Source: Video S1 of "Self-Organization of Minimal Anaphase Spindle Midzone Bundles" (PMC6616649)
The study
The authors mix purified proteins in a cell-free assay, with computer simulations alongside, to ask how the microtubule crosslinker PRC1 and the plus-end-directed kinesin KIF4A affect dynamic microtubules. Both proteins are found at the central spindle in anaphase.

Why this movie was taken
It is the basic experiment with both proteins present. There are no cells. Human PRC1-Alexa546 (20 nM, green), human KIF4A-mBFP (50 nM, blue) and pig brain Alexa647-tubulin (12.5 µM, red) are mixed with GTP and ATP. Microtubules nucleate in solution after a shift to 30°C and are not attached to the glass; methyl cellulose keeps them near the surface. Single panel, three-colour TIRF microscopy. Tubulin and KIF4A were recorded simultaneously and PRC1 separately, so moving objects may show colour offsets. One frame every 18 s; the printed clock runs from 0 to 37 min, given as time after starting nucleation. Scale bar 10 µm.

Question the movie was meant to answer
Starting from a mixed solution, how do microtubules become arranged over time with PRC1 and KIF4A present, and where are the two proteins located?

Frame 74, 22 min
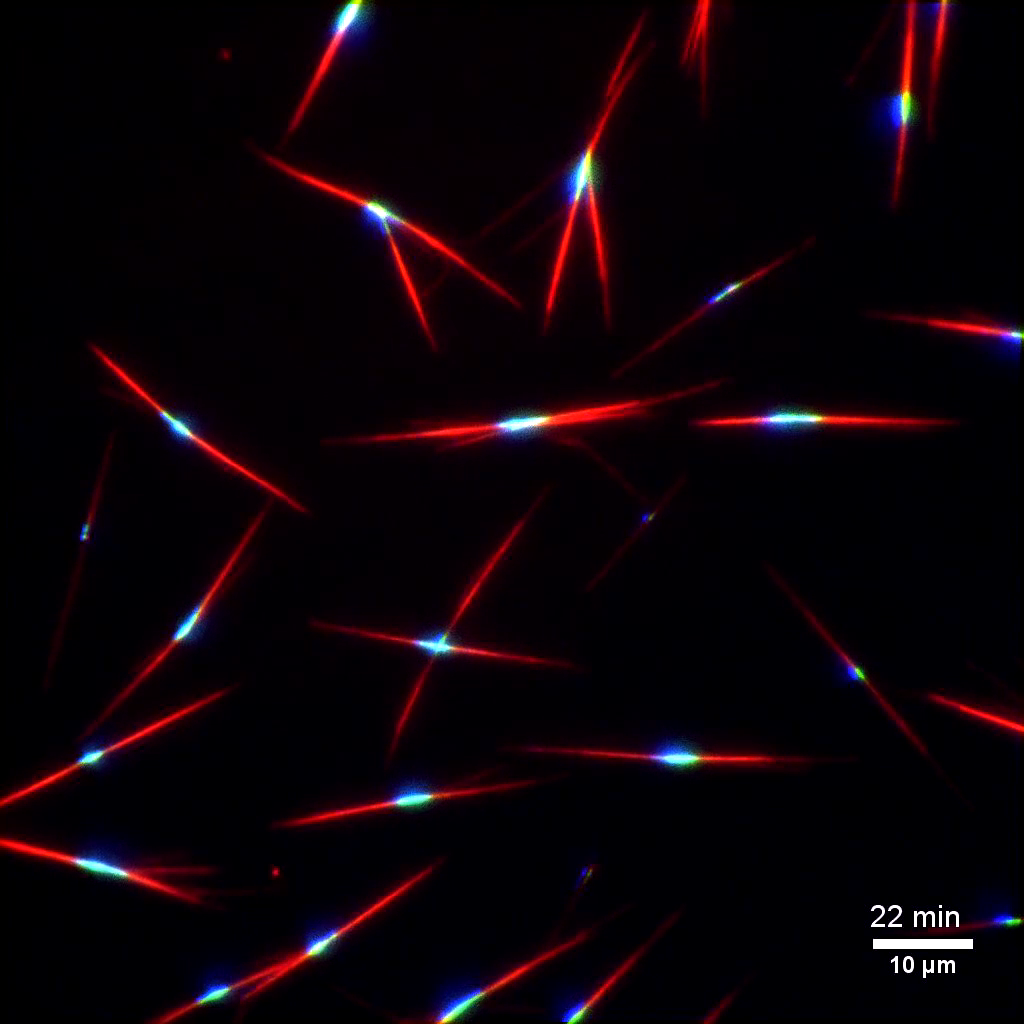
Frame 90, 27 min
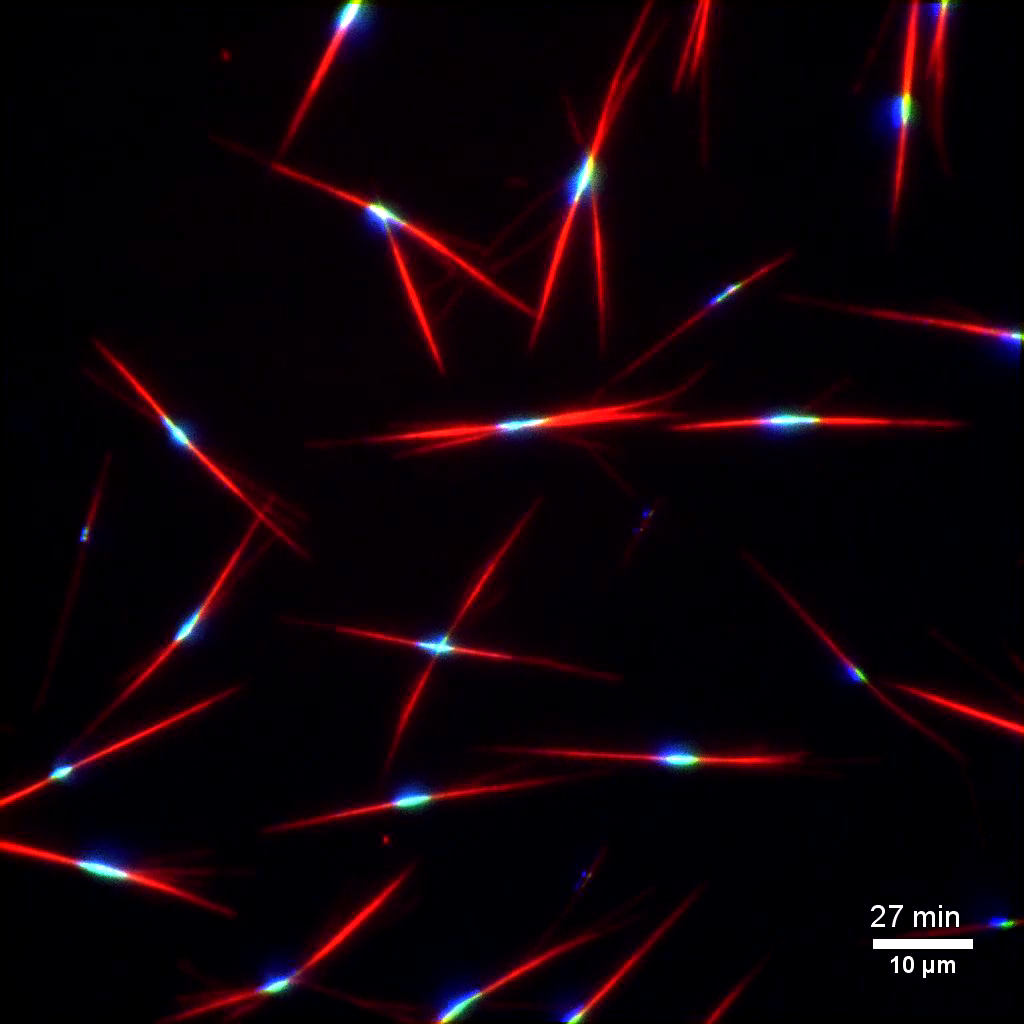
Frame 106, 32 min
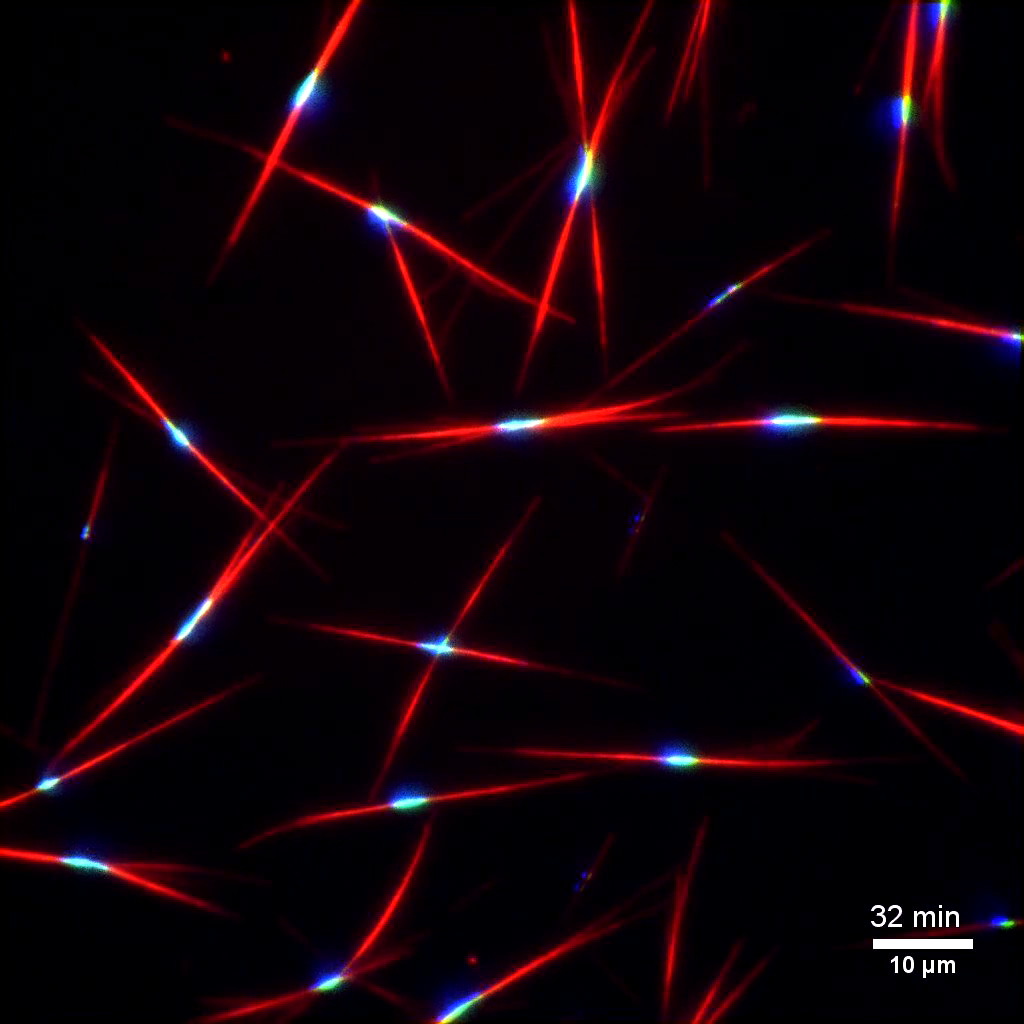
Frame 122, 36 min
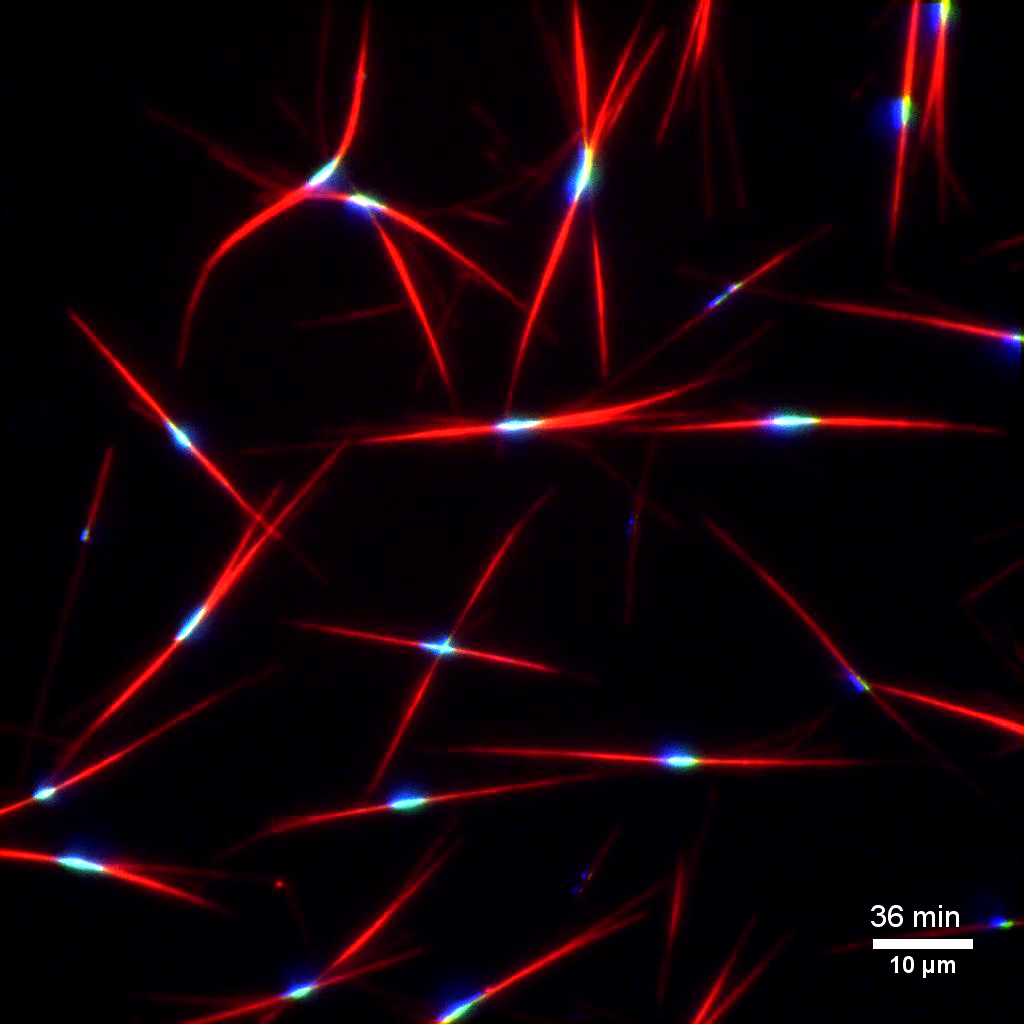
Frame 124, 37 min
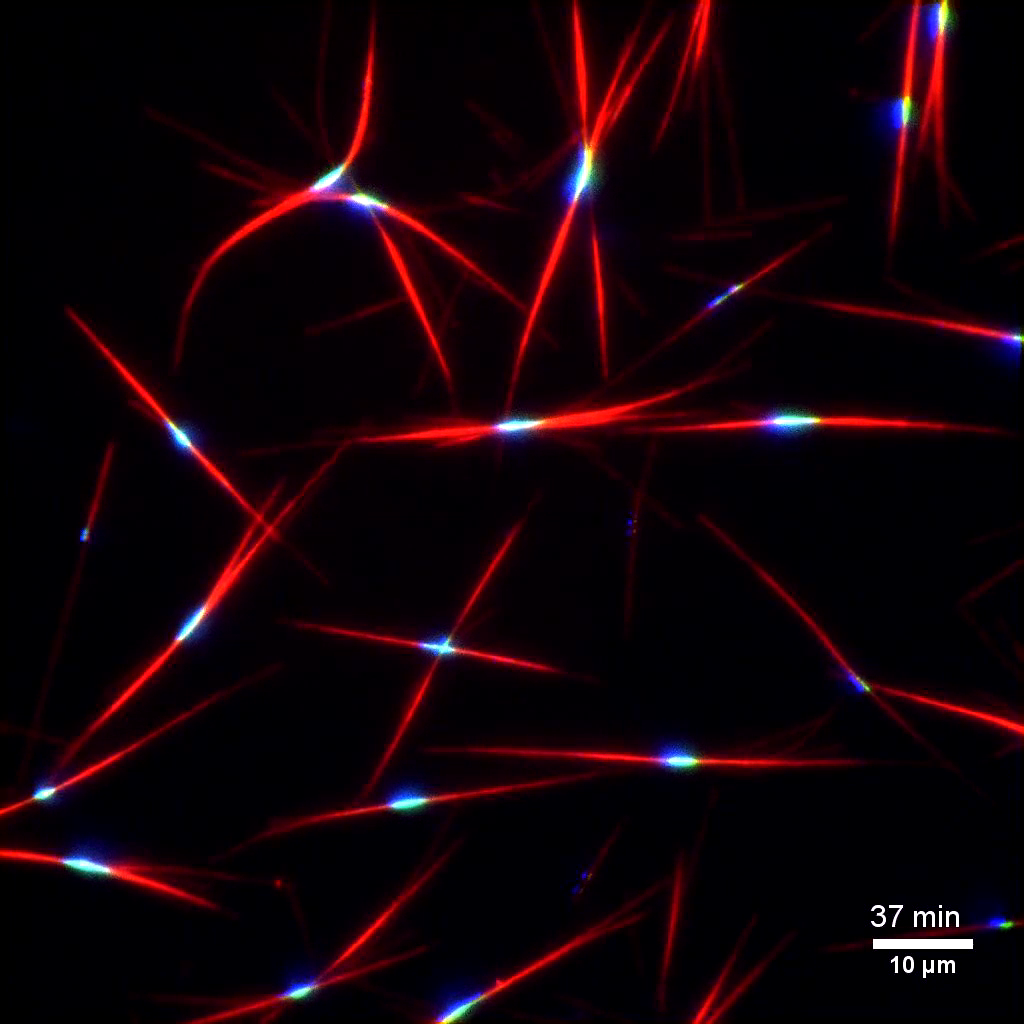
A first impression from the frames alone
Stop, jump, retreat and final collapse through a crossing with no detectable motor. Seen: the arm crossing persists for minutes. The upper-left centre then jumps about 6 µm in one interval, drifts back, and between about 35 and 36 min closes rapidly while its arms bend sharply, one into a long hook. No PRC1 or KIF4A signal is visible at the original crossing. Inference: this resembles stick–slip, with a few unseen motors pulling against snagging. Pull may become strong only when the crossing reaches the dense overlap, because in frames 109–116 the crossing lies close to the upper zone just before collapse. A trigger distance between crossing and overlap would explain why other crossings stay inert.

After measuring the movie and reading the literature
Microtubule bundles jump, stall, then reel together
In one event, two microtubule bundles with crossing arms stayed still for minutes, then one slid about 7 µm toward the crossing within 18 seconds while the other's arm bent toward it, stalled, slipped back and finally merged, which fits pulling by too few motors at the crossing to be seen.

What cannot be tested here comes first. No movie removes ATP or KIF4A after bundles form, motors are not visible singly, and the jumping bundle's outer end lies outside the field. A correlation of velocity with arm bending over all frames was null. The cause below is therefore inferred, from one bundle pair.

These bundles have a central overlap rich in PRC1 and KIF4A, where plus ends meet, with arms pointing outward by their minus ends. A motor linking two crossing arms should pull both overlaps toward the crossing.

The reported sequence is real. The upper-left bundle hardly moved for six intervals before frame 90, its arm tip touching the forked group's left arm. By frame 91 it had slid 6.6 µm along its own axis. All channels moved together and other overlaps stayed put, so this is not flow or a stage shift. It came within 1.2 µm of the crossing, stalled, slipped back 4 µm by frame 106, returned, and merged from frame 116.

The most useful measurement is the direction of bending, in this one jump. As the bundle shot downward, the crossed arm bent upward by about 0.6 µm, toward the incoming overlap, in frames 91-92, then relaxed. Passive drag would bend it the other way. In the retreat the arm was carried along with the bundle, so the link apparently still held while something, perhaps at the far arm, pulled back.

No PRC1 or KIF4A peak was found at the crossing. The display is clipped, so this means 'few', not 'none'.

The proposed trigger distance fails: the jump began with the overlap edge 13.7 µm away, and 1.2 µm was followed by retreat. Final merging ran at about 50 nm/s against at least 368 nm/s for the jump, close to the 46 and 75 nm/s reported for PRC1/Kif4A and Kif4A-tip sliding in PMC6200392.

One stop-then-jump event was confirmed in each of the other two movies with KIF4A, though one step of about 1.2 µm/s exceeds the single-motor speed. The PRC1-only movie had no step over 2.5 µm in 1259, against 2 in 1726 here: compatible, but too few to prove KIF4A dependence. That support comes from the authors, who state that contacting bundles fuse through KIF4A motility, show it in Figure 2B, and saw no overlap-moving fusion without KIF4A.

So this is a vivid instance of a reported behaviour. What I did not find described, in the text passages and Figures 1-2 seen, is the intermittent timing and the bending of the contacted arm. Figure 3 was not opened.

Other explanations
Stage shift, flow or frame splice: other overlaps barely moved. Under 2%.
Release of elastic compression (arm tip abutting the other arm, or a bend outside the field): the contacted arm lay at its resting position before the jump and overshot toward the incoming overlap, but the far arm cannot be seen and the 1.2 µm/s mmc5 step also leaves room for this. About 13%.
Pull or push from an unseen neighbour above the field: predicts the crossed arm being dragged with the motion, as seen in the retreat (frames 103-106) and opposite to the jump (frames 91-92). About 12% for the jump, about 60% for the retreat.
PRC1 or crowding alone: no late step over 2.5 µm in the one PRC1-only field, and the paper reports no overlap-moving fusion without KIF4A. Low; one field with longer overlaps is a weak control.
First reader's trigger distance: contradicted by 2 of 3 episodes (jump from 13.7 µm; 1.2 µm followed by retreat; only the final merging fits).

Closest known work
Nearest, opened: PMC6616649 (source): the same phenomenon, KIF4A-driven fusion after bundle contact, text plus Figure 2B. Left as new in what I read: stop-and-jump timing, speed, retreat, and bending of the contacted arm, from one bundle pair.
PMC6200392 (opened, keyword passages): PRC1/Kif4A slides antiparallel microtubules at 11-46 nm/s and stalls when end-tags meet; Kif4A end-tags contacting another microtubule drive tip-mediated movement at 75±25 nm/s. Same: motor-rich ends pull on a contacted microtubule at speeds like the 37-56 nm/s final reeling. Differs: immobilised microtubules, visible plus-end tags, no multi-micron jump at an arm-arm crossing in those passages.
PMC6533735 (search opening only, not opened): yeast microtubules meeting obliquely rotate into alignment by motor-driven pivoting.
PMC6198040 (search opening only, not opened): KIF11/HSET polar or nematic networks.

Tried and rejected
Went against the reading: (1) rank correlation of bundle velocity with arm bend over frames 91-116 was null (rho -0.16, p=0.43; also null for 91-110 and 94-110), because the arm also bends upward in retreat; the bend argument rests on two frames. (2) The large-step screen gave 2 of 1726 (main) against 0 of 1259 (PRC1-only) after frame 40: too few to separate. It skips edge-touching objects, so it did not itself count the frame 90-91 jump; it did find the frame 51 fusion, which is visible. (3) The same screen listed 23 candidates in mmc4 and mmc5; 3 were inspected, 2 confirmed (mmc5 left, mmc4 left) and 1 was a tracking swap (mmc5 right, frame 126); 20 are unchecked. (4) The mmc5 step at about 1.2 µm/s exceeds the single-motor speed.
Corrected errors: one panel's scale was misread (redone in 25); the first track put the jump one frame late because of a fragment; the 'bg' column of a check was contaminated by the overlap after frame 91 and not used. Trigger distance tested and rejected.

